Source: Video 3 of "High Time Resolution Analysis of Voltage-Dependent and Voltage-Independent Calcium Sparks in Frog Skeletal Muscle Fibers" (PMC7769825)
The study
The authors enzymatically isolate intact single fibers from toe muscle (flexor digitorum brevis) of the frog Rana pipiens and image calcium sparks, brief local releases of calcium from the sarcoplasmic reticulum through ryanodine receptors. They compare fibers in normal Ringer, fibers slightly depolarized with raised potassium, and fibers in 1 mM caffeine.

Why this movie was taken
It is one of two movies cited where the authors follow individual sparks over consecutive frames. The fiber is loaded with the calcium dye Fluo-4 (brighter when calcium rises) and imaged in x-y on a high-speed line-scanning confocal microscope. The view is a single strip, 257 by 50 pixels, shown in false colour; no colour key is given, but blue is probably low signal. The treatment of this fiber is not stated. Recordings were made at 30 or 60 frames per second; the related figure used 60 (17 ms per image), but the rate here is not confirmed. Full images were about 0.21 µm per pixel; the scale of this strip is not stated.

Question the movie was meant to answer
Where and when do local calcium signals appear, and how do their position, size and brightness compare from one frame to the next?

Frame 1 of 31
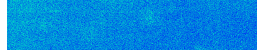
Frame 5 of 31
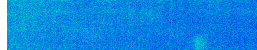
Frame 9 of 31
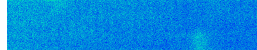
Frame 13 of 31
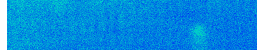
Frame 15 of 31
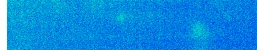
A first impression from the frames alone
One release event travels across the fiber along one sarcomere level without becoming a wave. Frames: a Fluo-4 patch enters at one edge, and its maximum moves to near the opposite edge (about 7 µm if the full-image scale of 0.21 µm per pixel applies), with a tail that fades behind it. It stays narrow along the fiber until about frame 24. Passive diffusion should not move a maximum forward or re-brighten it. Established: calcium from one ryanodine receptor cluster can recruit others, and a Z-line's triads form a dense transverse array. Inference: sequential recruitment is confined to one Z-line and is too weak to ignite neighbouring sarcomeres or a wave. A tilted source passing through the focal plane, a moving bright object, or a larger event outside the view could imitate it.

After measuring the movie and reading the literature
Calcium release hops along one muscle Z-line
In one event in a frog muscle fiber, a patch of calcium release moved about 7 micrometres along one Z-line in uneven steps, and late on a second patch lit up about one sarcomere away; this fits release sites triggering one another, but the trigger was not tested.

What could not be tested comes first: nothing in these movies tests what drives the spread. There is no calcium buffer, blocker, second focal plane or stated treatment, and only one long event in one fiber.

A frog fiber has transverse rows of calcium release sites at every Z-line, about 2 µm apart. In this movie an event enters at one edge of a 10-µm-tall strip and works along one row. The static banding repeats every 9.75 px, as in the full-frame movie, so a pixel is about 0.21 µm. In frames 4-23 the patch stays within about 1 px of one band while its maximum moves about 7 µm; rows light up in order and decay behind. The fiber itself does not move.

The motion is stepped. A fixed source fails. Five fixed sites, fitted from even starting positions, beat a glide of one spark-sized source with as many parameters, and none of 108 simulated glides gave such a result. Against this, three sites did no better than a simple glide, the five-site fit is not perfect, and an extended gliding source was not tried. The number of sites is therefore open.

The first reader was wrong on two points. The strip is a small part of the fiber, so the event does not cross the fiber. And it does not stay on one sarcomere level: from frames 25-26 the brightest source lies about one band away while the old one fades. Whether it was triggered or arose by chance is unknown.

The best reading is that sites trigger one another through released calcium (about 80% for this event; trigger inferred). The main rival, a larger out-of-view event seen in section, cannot be excluded.

The long run repeats in 0 of 2 other movies. Video 2 has a 2-µm hop along one band, but in the same field, and also successive sources on different bands, so a preference for the Z-line is not shown. Video 1 is too slow: frame-to-frame neighbours are no more common than chance. Some 'travelling sparks' linked at 30 FPS might thus be coincidences, an inference from one movie.

The paper cites this movie as a traveling spark, explains it by CICR and reports longer travel along the Z-line direction in caffeine; with depolarization added, X and Y look equal. PMC13297114 argues for sequential recruitment from brightness steps and cites earlier frog work that I could not open. New here is only one event's path, dwell points and late sideways step. Speed is uncertain: 28 µm/s at 17 ms per frame, several times more if spark duration sets the clock.

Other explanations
1. A larger release event or wave mainly outside the strip or focal plane, seen in section: about 10%. For: it enters from the edge, the inferred source is strongest at y = 48, one plane only. Against: spark-sized along x (sigma 4.5-7 px in frames 4-23), with dwells and re-brightening. Not excludable with these data.
2. Unrelated sparks that line up: about 5%. Against: five sites in order on one band, when x below 160 gave 9 detections in 31 frames. More plausible for the final sideways step alone.
3. A moving bright object or a source drifting through focus: about 4%. Against: stationary fiber pattern and decaying tail, preference for discrete sites, late sideways step.
4. Passive diffusion or scan skew: about 1%. A fixed source fails; travel lasts about 20 frames.

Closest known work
Nearest opened: PMC7769825 (source): same movie, same CICR reading, averages over frame pairs; left as new is only one event's path, dwell points and late sideways step.
PMC13297114 (Biomolecules 2026, same group; opened, read in part): stepwise rises in spark brightness in line scans, read as sequential recruitment of RyR groups. Same idea; differs in showing steps in brightness, not a site-to-site path in x-y. It cites Zhou et al. (its ref. 22) for sequential propagation needing parajunctional channels found only in frogs; I could not open that paper (from memory J Gen Physiol 2005; a check failed), and it may already show such paths.
Brum et al. 2000 (fast 2-D imaging of extensive spark sources in frog): title seen in a reference list only, not opened; it may also cover this.
PMC10205181 (rat heart; passages opened): 'triggered saltatory' activation of neighbouring RyR2 clusters, inferred from recurring sites.
PMC8373864 (honey bee muscle; passages opened): isolated release events; no such path in the passages read.

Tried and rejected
Single fixed source: rejected. Three fixed sites: no better than a simple glide (BIC 2053 against 1977). Glide of a spark-sized source: rejected, 0 of 108 simulations; an extended gliding source was not tried. First site fits began from positions picked by eye; repeated from even spacing. Drift, repeated frames, bleaching: none. Frame-to-frame linking in Video 1: no excess over chance, while the same linking finds 0.86-0.88 persistence at lag 1 in the strips. 'Never leaves one sarcomere level': rejected. 'Crosses the fiber': rejected. Preference for the Z-line direction: not shown, 1 fiber, and Video 2 contains successive sources across bands.

